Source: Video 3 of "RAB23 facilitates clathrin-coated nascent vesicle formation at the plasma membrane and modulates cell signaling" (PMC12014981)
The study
The authors ask whether and where RAB23 acts in endocytosis, and whether this matters for cell signalling. They compare primary cells derived from the calvaria (skull vault) of E15.5 wild-type and Rab23-/- mouse embryos; these cells can differentiate into osteoblasts.

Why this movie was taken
It is the wild-type half of a wild-type versus Rab23-/- comparison. Cells were serum-starved for 1 h, given a 5 min pulse of Alexa 594-labelled transferrin (a standard endocytic cargo that binds a surface receptor), washed, and filmed live by confocal microscopy (63x oil objective, 594 nm excitation) at 1 s intervals for 5 min, from 5 to 10 min on the paper's clock. White dots are transferrin. The images were segmented, using a membrane dye to mark the cell edge, so that only the cell periphery is shown; the dark centre has been cut out. Single panel; no clock or scale bar in the frames.

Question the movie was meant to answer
How do the position, movement and brightness of transferrin at the periphery of a wild-type cell behave over these 5 min?

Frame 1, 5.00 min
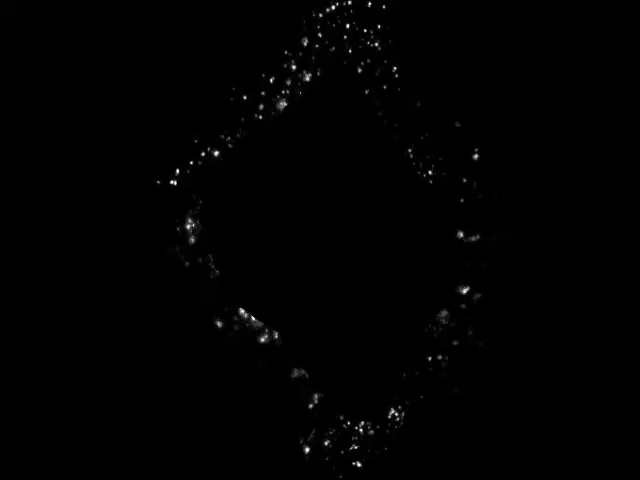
This wild-type calvarial cell is taking up iron-carrying transferrin through its transferrin receptors. In other cells, these receptors gather in clathrin-coated pits, and dynamin cuts the pits off as vesicles within about a minute. The vesicles uncoat and fuse with early endosomes, where acid strips the iron. The receptor then returns to the surface with its apo-transferrin, either quickly from peripheral endosomes or more slowly through a compartment near the nucleus. Serum starvation removed competing bovine transferrin and freed receptors, and the wash ended the supply, so the movie follows one cohort of cargo. It asks how that cohort behaves in the peripheral zone, as the reference for cells lacking RAB23.

At the start, the cargo is already concentrated in discrete carriers rather than spread evenly along the plasma membrane. Small, separate puncta crowd one tapered end of the cell and line the adjoining edge; these are probably coated pits, vesicles or small early endosomes, which transferrin alone cannot tell apart. Larger, irregular patches along the flanks are probably sorting endosomes or clustered vesicles. One frame cannot show movement, and because the interior is masked, a later loss of peripheral signal could mean inward transport, recycling, focus drift or bleaching.

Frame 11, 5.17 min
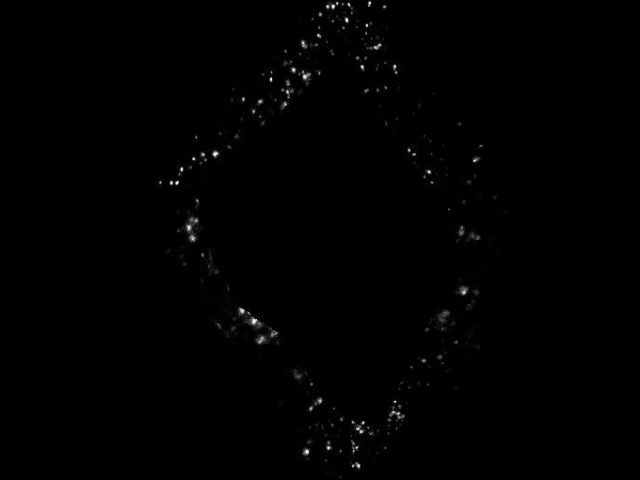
The carriers differ in mobility within this one cohort of transferrin. Along the thin edge leading to the cell's lateral tip, a row of bright puncta holds nearly the same places for 10 s, so these carriers are anchored. They could be coated pits still attached to the membrane, since pits elsewhere last tens of seconds, or endosomes tethered to the cortex.

Farther along that edge, toward the crowded tapered end, a broad patch is more dynamic. It turns diffuse and within about 5 s is gone, with several small puncta in and around its place, while a neighbouring patch persists. This fits a loose vesicle cluster separating or an endosome giving off carriers, probably along microtubules, but an endosome slipping out of focus or under the mask could look the same.

Elsewhere, puncta mostly shift over short distances. The periphery shows no clear overall loss of cargo yet, so there is no sign of wholesale clearance inward or by recycling.

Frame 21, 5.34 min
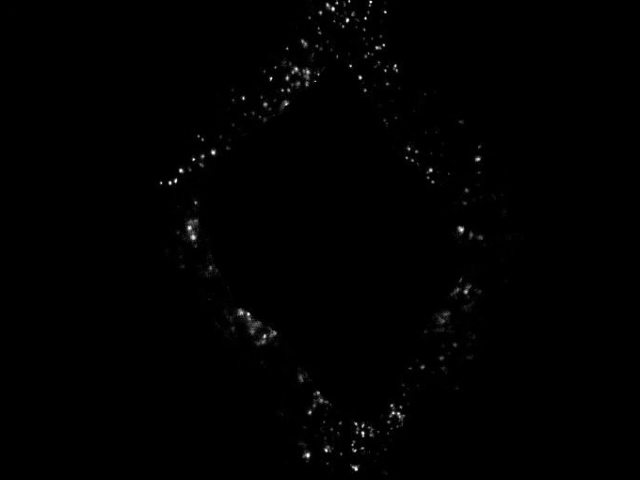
The larger transferrin carriers are being remodelled while small ones at the cell edge stay put. On the flank opposite the lateral tip, one compact bright carrier breaks up within about 3 s and becomes a loose group of smaller spots by the end. A bright patch between the lateral tip and the crowded end likewise loosens into several puncta. Both fit a sorting endosome fragmenting or sending out tubules that carry receptor, or clustered vesicles spreading apart.

The traffic is not only dispersal: another carrier on the opposite flank becomes more compact and brighter, perhaps by fusion or clustering, although movement into focus could do the same. Bright spots in the patch below the lateral tip blur into a broader, diffuse mass, so their cargo is rearranged rather than clearly lost.

The row near the lateral tip has now held its order for 20 s with only slight shifts, still within a coated pit's lifetime, so pits and tethered endosomes both remain possible. Peripheral cargo shows no clear net clearance.

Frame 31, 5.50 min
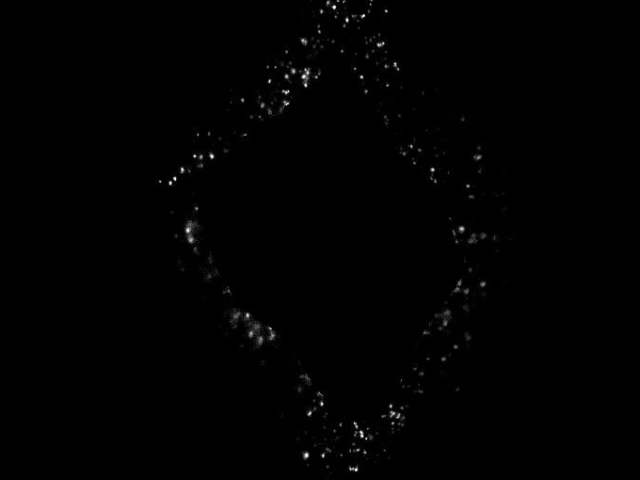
Peripheral transferrin carriers now gather as well as scatter, as expected of early endosomes that tether, fuse and separate. Between the lateral tip and the crowded end, puncta of the patch that had loosened draw into a tight bright cluster within about 3 s and stay together, so the earlier dispersal was partly reversible. Just below, two neighbouring puncta approach stepwise and by 5.47 min form one elongated carrier. This could be docking or fusion, because confocal resolution cannot show whether their membranes merged.

Nearer the lateral tip, two small puncta steadily move apart, so they are independent carriers, perhaps on separate tracks. On the opposite flank, a loose group spreads into more distinct spots.

The row at the edge keeps its order after 30 s, with individual puncta wobbling slightly, which suggests tethering with some slack rather than complete immobility. Cargo is being redistributed locally, still without clear net clearance from the periphery.

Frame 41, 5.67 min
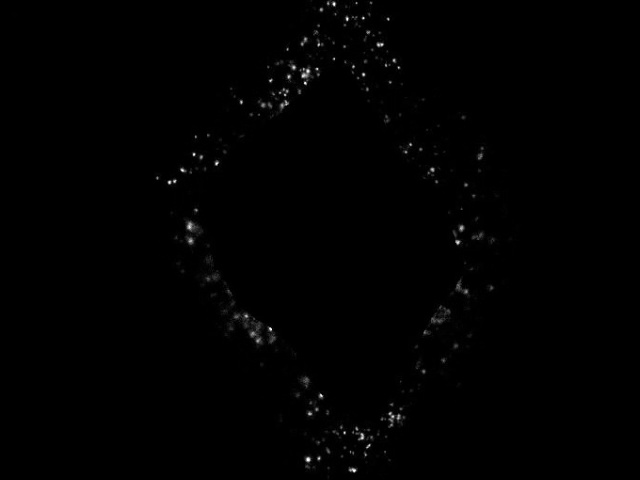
At least one carrier of the edge row is tethered only temporarily. The bright punctum at the row's inner end, on the side away from the lateral tip, holds its place at first, then between 5.59 and 5.64 min steps away from its two neighbours toward the masked interior and stops again. That stop-and-go movement fits an endosome or uncoated vesicle briefly engaging a motor, probably dynein on a microtubule, and makes a coated pit fixed to the membrane unlikely for this carrier. Its neighbours barely move, so the whole cell edge did not shift.

Traffic also runs outward: a punctum on the opposite flank shifts toward the cell edge and dims, which could reflect recycling transport or a change in focus.

The elongated carrier formed by 5.47 min lengthens, then resolves into several small puncta by 5.67 min. This favours transient docking or clustering over lasting fusion, though fission after fusion remains possible. The tight cluster just above it stays together. Peripheral cargo still shows no clear net loss.

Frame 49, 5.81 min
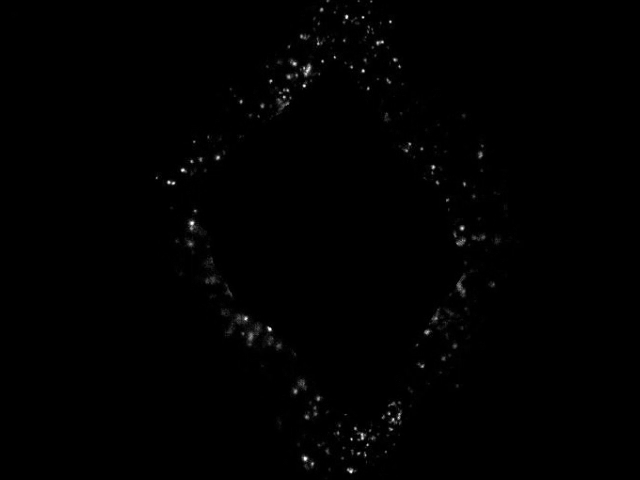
Peripheral transferrin carriers are still being reorganised locally, with lasting association in one place and dispersal in others. Between the lateral tip and the crowded end, the tight cluster draws its separate bright spots into a compact, elongated body by 5.76 min and keeps that shape. Its persistence since 5.50 min makes homotypic endosome fusion more plausible, though tightly tethered vesicles would look alike. Nearby, one of two paired puncta fades from its place as cargo beside the masked interior becomes more diffuse; it may have moved into that group or left focus.

On the opposite flank, a broad mesh-like patch steadily breaks into dim spots and strands, fitting endosome tubulation or vesicles spreading apart. At the other tapered end, a compact cluster opens into a ring of separate puncta.

The formerly tethered punctum near the lateral tip pauses, then makes a smaller shift after 5.76 min toward the crowded end, consistent with intermittent transport. The outer edge row holds. There is still no clear net loss.

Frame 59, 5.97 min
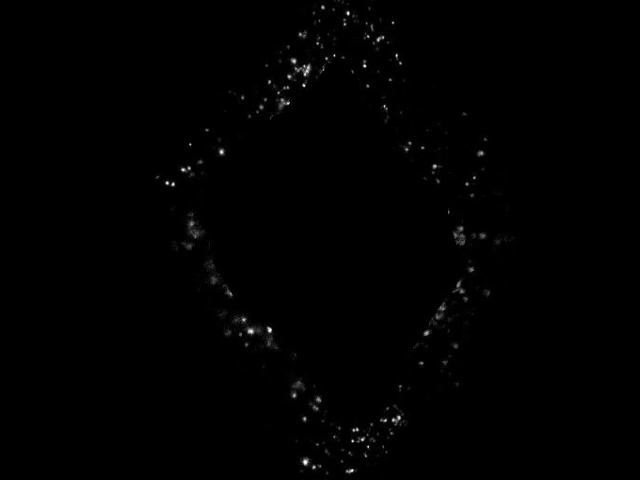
Transferrin carriers are now being concentrated as well as spread. On the flank between the lateral tip and the less crowded tapered end, a diffuse patch draws together by 5.84 min and becomes a compact bright carrier by 5.89 min, which lasts to 5.97 min. A smaller punctum stays separate beside it. Endosome fusion or tight vesicle clustering would explain this, though a shift into focus could add to the brightness. The opposite happens nearer the lateral tip, where a bright punctum gives way within about 2 s to diffuse signal. Dispersal or movement out of focus would both fit so fast a change.

The edge row is less fixed than it seemed. One punctum moves over several seconds up to its outer neighbour and pairs with it, while the inner, previously released one moves farther toward the crowded end. Intermittent motor transport is probable. The outermost pair stays near the tip, and the compact body near the crowded end persists. Peripheral cargo still shows no clear net clearance.

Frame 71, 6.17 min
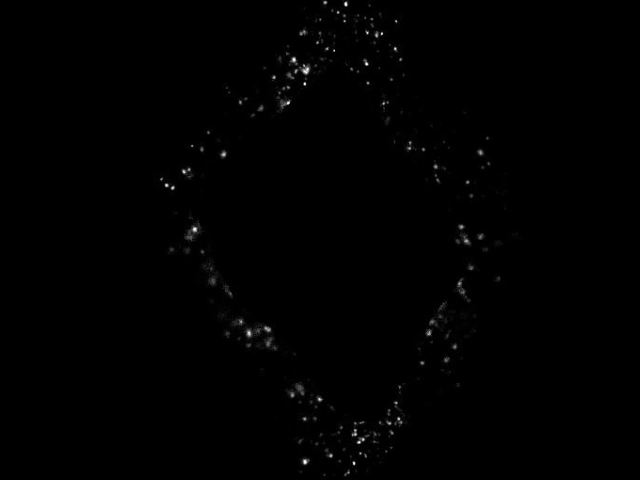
Transferrin carriers are now showing sustained outward transport as well as local rearrangement. On the opposite flank, a small carrier moves steadily over about 12 s away from the masked interior, toward that side's outer tip. Such persistent movement makes diffusion alone unlikely and fits motor-driven transport, probably kinesin on a microtubule. It could be recycling, but no delivery to the plasma membrane is seen. Close by, a mesh-like cluster resolves by 6.11 min into discrete puncta that stay apart, suggesting separating vesicles or endosome fission.

The edge row stays tethered: its two outer puncta shift only slightly together, while a faint carrier beyond them brightens near the lateral tip, by arrival or coming into focus. The compact carrier formed by 5.89 min persists, favouring a real endosome or stable cluster over a brief focus effect. Below the lateral tip, a bright core emerges in a diffuse patch only at the end, too recently to call fusion. There is still no clear net clearance.

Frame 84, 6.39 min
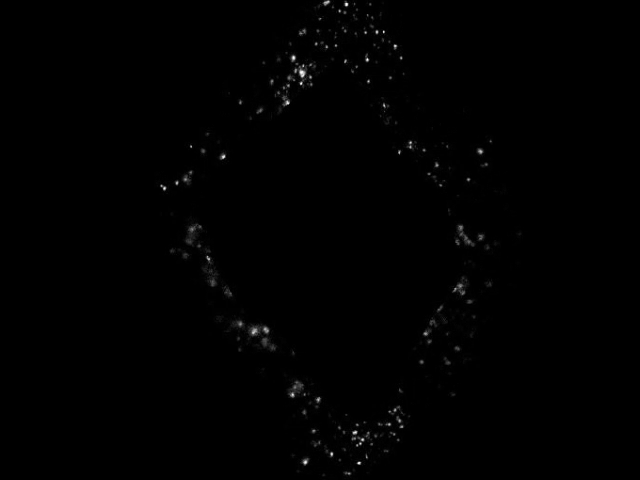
Transferrin carriers in the edge row are exchanging partners, so their tethering is loose and reversible. Near the lateral tip, the inner member of the outer pair steps away along the edge toward the crowded end between 6.28 and 6.33 min, then almost stops. The fainter carrier beyond them closes in on the punctum left behind. This repeats the stop-and-go behaviour of the earlier released carrier and fits brief motor engagement. The steady neighbour argues against movement of the whole edge. The next group inward loses its bright spot by 6.28 min and stays diffuse, by dispersal or a focus change.

The bright core below the lateral tip fades by 6.24 min, so it was not a lasting fused endosome. Farther down that flank, the persistent bright carrier and its neighbour draw closer but remain distinguishable, consistent with docking or clustering.

On the opposite flank, a small outer carrier drifts inward, so traffic there runs both ways. Peripheral cargo still shows no clear net clearance.

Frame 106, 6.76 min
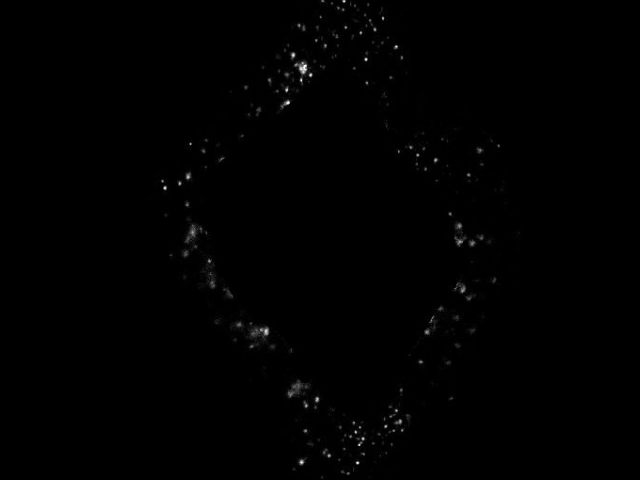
Transferrin carriers are separating on the flank opposite the lateral tip, toward the crowded end. There, a compact cluster holds together to 6.58 min, opens into a short row of three puncta by 6.64 min, then scatters, with one moving along the flank. Such ordered separation suggests vesicles untethering or an endosome dividing, perhaps along one microtubule. A neighbouring strand-like group fades gradually, by dispersal, inward transport or defocus. Farther from the crowded end, a punctum appears beside the masked interior at about 6.51 min, brightens and persists, so carriers probably also enter the visible zone.

In the edge row, the diffuse inner group tightens into a bright carrier by about 6.64 min, so its earlier loss was reversible. The outer faint carrier parts from its bright neighbour again. The earlier released carrier narrows from about 6.48 min into a sliver next to the mask, so it is probably sliding inward out of view. Below the lateral tip, the carrier persistent since 5.89 min becomes diffuse beside its still-bright partner, arguing against their fusion.

Peripheral signal has now dropped to about 80% of its starting level, yet the number of puncta has hardly changed. The carriers are therefore dimming more than disappearing, through recycling, splitting, defocus or bleaching.

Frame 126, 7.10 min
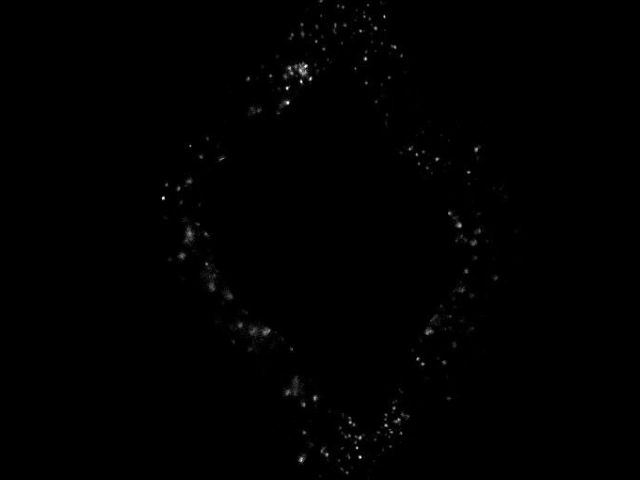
Transferrin carriers are travelling to join other groups while one dense cluster loosens. A faint carrier beside the masked interior, between the lateral tip and the crowded end, steps toward that end at about 6.85 min, pauses, then steps again and reaches a dim group by 7.01 min, where it can no longer be told apart. This stop-and-go approach fits a motor-driven vesicle docking with an endosome, but fusion is not resolved. Closer to the crowded end, the bright cluster opens from 6.93 min into a looser ring and chain of puncta around a surviving core, so at least part of it was tethered carriers rather than one fused endosome.

In the edge row, the bright outer punctum, until now the steady one, shifts along the edge away from the crowded end after 6.98 min, leaving its faint partner. Its two-minute stay outlasts the coated pits of about one minute measured in other cells (PMC2731173). Coated plaques can last that long, but release as an intact spot favours a tethered endosome.

The periphery is now clearly losing transferrin signal. It stands near 70% of its starting level, and every region has dimmed in this interval, including both tapered ends, although most puncta remain countable. Recycling, inward transport, defocus or bleaching could each contribute.

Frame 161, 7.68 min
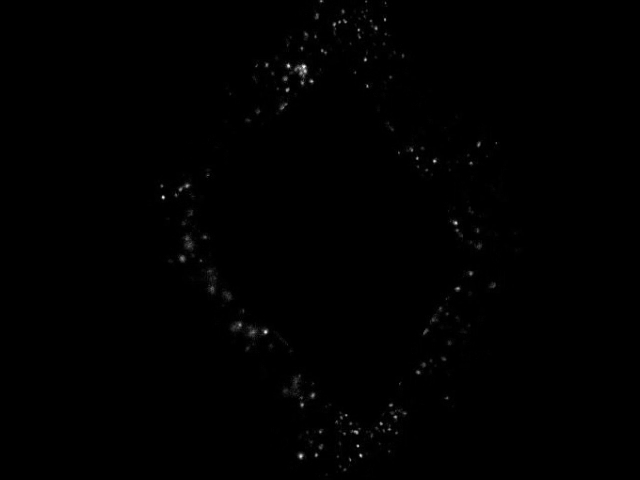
The cell edge between the lateral tip and the crowded end probably retracts locally and carries its transferrin carriers with it. Several neighbouring carriers there hold their places until about 7.43 min, then shift together toward the tip by 7.65 min. Separate motors would be unlikely to start so many at once, so edge retraction or cortical flow is likelier than individual runs, though a shared track could do the same. The outer bright punctum at the tip stays put, so the whole cell did not drift.

One of these carriers reaches the edge row's inner pair at about 7.48 min and cannot then be distinguished. Another settles beside the masked interior, and the rest fade or can no longer be separated, so the vacated stretch loses most of its visible cargo. The inner pair itself came together by about 7.30 min, and a further punctum steps up to it after 7.48 min.

Between the lateral tip and the less crowded end, a thin strand appears by 7.30 min exactly along the mask border and follows its bend. It is more likely the exposed rim of an endosome mostly hidden by the mask than a recycling tubule. Peripheral signal is now about 60% of its starting level.

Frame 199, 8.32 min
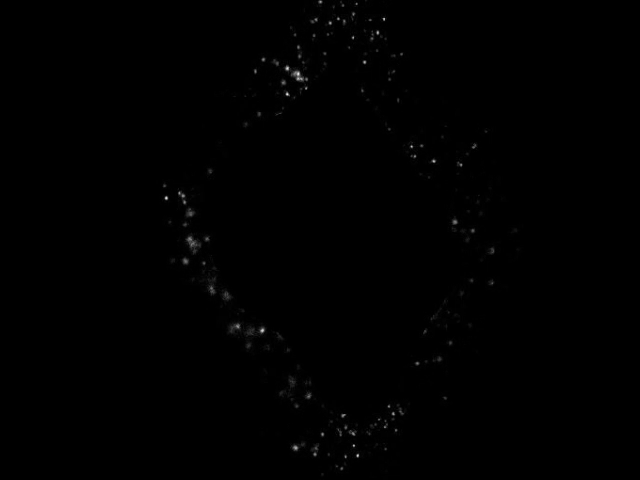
Transferrin is leaving view on the flank opposite the lateral tip. Toward the less crowded end, signal there falls by more than half in this interval, and visible puncta drop from about 21 to 11. From about 7.79 min, carriers next to the masked interior narrow into a thin line lying along the mask border, and a compact carrier near the crowded end thins against the mask in the same way. These slivers fit carriers sliding inward under the mask better than recycling tubules. Part of the loss is therefore probably inward movement of cargo, or of the flank itself, with recycling and defocus also possible.

The edge-row carriers near the lateral tip break up and regroup, so their association is clustering rather than stable fusion. The inner chain tightens by 7.90 min, scatters into four puncta by 8.00 min, then realigns by 8.10 min as three in a line pointing away from the crowded end, perhaps along a microtubule. The outer bright punctum and several neighbours then shift slightly inward together, suggesting a small further retraction of this edge.

One carrier persists beside the mask in the stretch that emptied toward the crowded end. Signal is now about half its starting level, and the flank between the lateral tip and the less crowded end keeps its cargo best.

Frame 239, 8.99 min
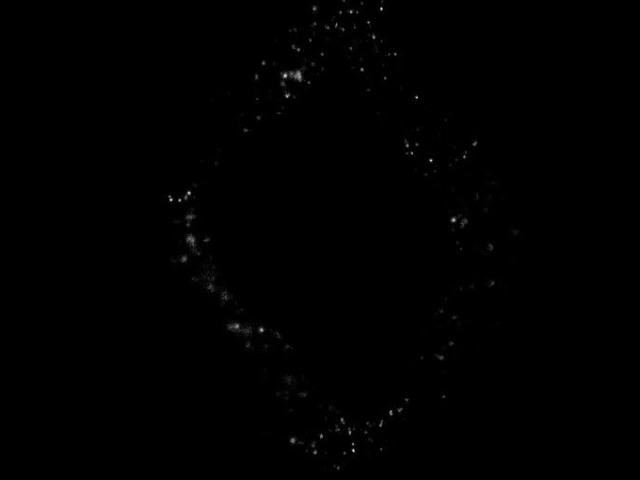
Transferrin carriers are lining up in chains while one pair meets and parts. Near the lateral tip, the inner three-punctum line breaks up by 8.54 min, and its carriers bridge toward the outer punctum, ending as an arc between edge and mask. The outer punctum creeps inward while the nearby flank patches stay put, so this is local tether slack or transport rather than retraction of the whole edge.

In the cluster near the crowded end, a bright punctum moves onto a dimmer neighbour by 8.78 min, and two spots are again visible by 8.99 min. This favours transient docking over stable fusion.

On the opposite flank, the line of cargo along the mask fades out by about 8.6 min, leaving a few separate puncta. Nearer the crowded end, a carrier appears at 8.83 min, runs away from that end until about 8.91 min and then almost stops, probably motor transport ended by tethering. At the other tapered end, puncta form a row toward the opposite flank, perhaps along a microtubule.

Net loss is now clear. Peripheral signal is a little over 40% of its starting level, and both tapered ends have fallen to about a third. The flank between the lateral tip and the less crowded end keeps about half its signal and all its puncta, so the loss is uneven.

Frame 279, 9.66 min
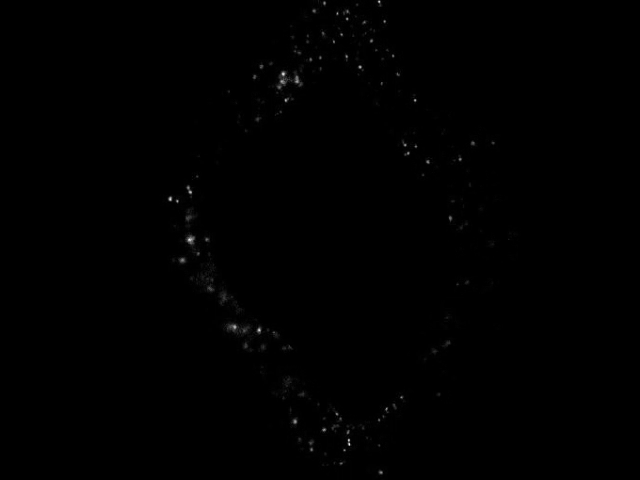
Transferrin carriers keep switching between tethering and transport, while cargo loss becomes uneven around the cell. At the less crowded end, a bright punctum stays put until about 9.50 min, then runs along the flank away from that end, still going at 9.66 min. A late start and fast run like this fit motor engagement, probably on a microtubule.

Near the lateral tip, the arc splits into an outer and an inner pair. The inner two touch and part repeatedly, again favouring tethered neighbours over fusion. The dense body near the crowded end opens by 9.21 min into distinct puncta around a gap and stays that way, so much of it was clustered carriers.

On the opposite flank, the bright pair beside the mask fades from about 9.21 min to one small spot, and outer carriers there nearly vanish, though one punctum appears farther out by 9.08 min and persists. Because carriers on the flank between the lateral tip and the less crowded end stay bright, uniform bleaching cannot explain this; inward transport, recycling or local defocus could. Over the whole periphery the earlier fall has stopped, with signal level over this interval, so the cargo that remains is leaving slowly.

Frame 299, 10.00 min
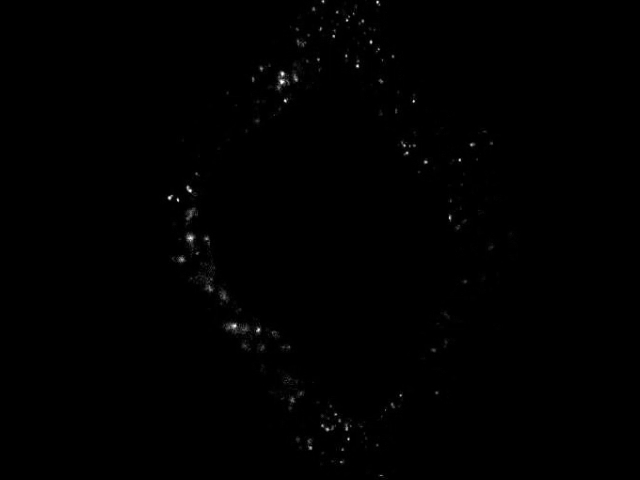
A transferrin carrier keeps moving away from the less crowded end, extending the run noted at 9.66 min but more slowly. It meets a faint carrier ahead of it at about 9.75 min, and the two travel on side by side as one broad body to about 9.87 min. By 10.00 min they can be told apart again, with the bright one leading. Directed movement fits motor transport, probably on a microtubule, and the meeting is transient contact or docking rather than fusion.

At that end, puncta rearrange into an arc, while near the lateral tip the outer pair stays tethered and the inner pair closes until barely resolvable. In the dense body near the crowded end, bright spots persist on one side and the other side dims. Carriers all around the cell turn brighter at once in the last frame, so that rise is probably imaging rather than new cargo.

By 10 min, the wild-type periphery still holds many carriers that alternate between tethering and short runs, with loss clearest on the opposite flank. RAB23's contribution can only be judged against the mutant.

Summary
Transferrin receptors carry transferrin in through clathrin-coated pits to early endosomes, which in other cells return the receptor to the surface. Because the wash ended the supply, this wild-type cell was handling one cohort of cargo.

At 5.00 min the cargo was already in discrete carriers, small and crowded at the tapered ends and larger and more diffuse on the flank between the lateral tip and the less crowded end. Carriers alternated between holding their place and short runs, probably tethering and motor transport; early endosomes in other cells likewise switch between runs and rests (PMC3167862). One in the edge row left its neighbours at about 5.64 min, one on the opposite flank moved outward at 5.97-6.17 min and then drifted back, and one at the less crowded end ran along the flank from 9.50 min. Groups gathered and separated repeatedly. The dense body near the crowded end was compact by 5.76 min, loosened from 6.93 min and opened by 9.21 min, favouring clustering over stable fusion for much of it. At 7.43-7.65 min several carriers beside the edge row shifted together toward the lateral tip, probably as the edge retracted. Signal fell widely from about 6.4 to 9.0 min, then levelled off.

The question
The movie answers this largely for one cell. Position: transferrin stays in puncta, lost most from the flank opposite the lateral tip and kept best on the flank between the tip and the less crowded end. Movement: mostly local and stop-and-go, with occasional directed runs inward, outward and along the edge. Brightness: total peripheral signal was about 91% of its starting level at 6.39 min, 68% at 7.10 min, 51% at 8.32 min and 43% at 8.99 and 9.66 min. Both tapered ends had fallen to about a third by 8.99 min, and the lower part of the opposite flank to about an eighth by 9.66 min. A sudden overall brightening in the last frame makes the exact final loss uncertain.

Bleaching alone is unlikely, because loss was uneven and the paired Rab23-/- movie, measured in the same way, kept about 95% of its signal at 8.99 min, with carriers that changed place far less. The fixed mask and single focal plane still hide whether wild-type cargo went inward, was recycled or left focus. The file changes image only about every 2.5 s on this clock, so faster steps are missed, and one cell of each genotype cannot establish what RAB23 does.

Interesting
Loss differs sharply by region. The opposite flank falls from about 30 puncta to 8, while the flank between the lateral tip and the less crowded end keeps about 30 to 35. Regional differences in inward transport or recycling could cause this, as could cell thickness and focus. I am confident of the pattern, not the cause. Test with z-stacks of the unmasked cell and clathrin, EEA1 and RAB4 markers.

Edge-row carriers lose their wide spacing and gather near the lateral tip by 7.68 min, remaining there as two pairs at 10.00 min while the stretch toward the crowded end empties. Because several moved together, slow edge retraction or cortical flow is likelier than separate motor runs. Film with actin, microtubule and membrane markers, with and without nocodazole or latrunculin.

Thin strands at 7.30-8.32 min look like recycling tubules but lie along the border of the masked interior, so they are probably rims of hidden carriers. Unmasked super-resolution imaging of transferrin with SNX4, which is found on tubules and needed to keep transferrin receptor from degradation in other cells (PMC3972091), would decide.

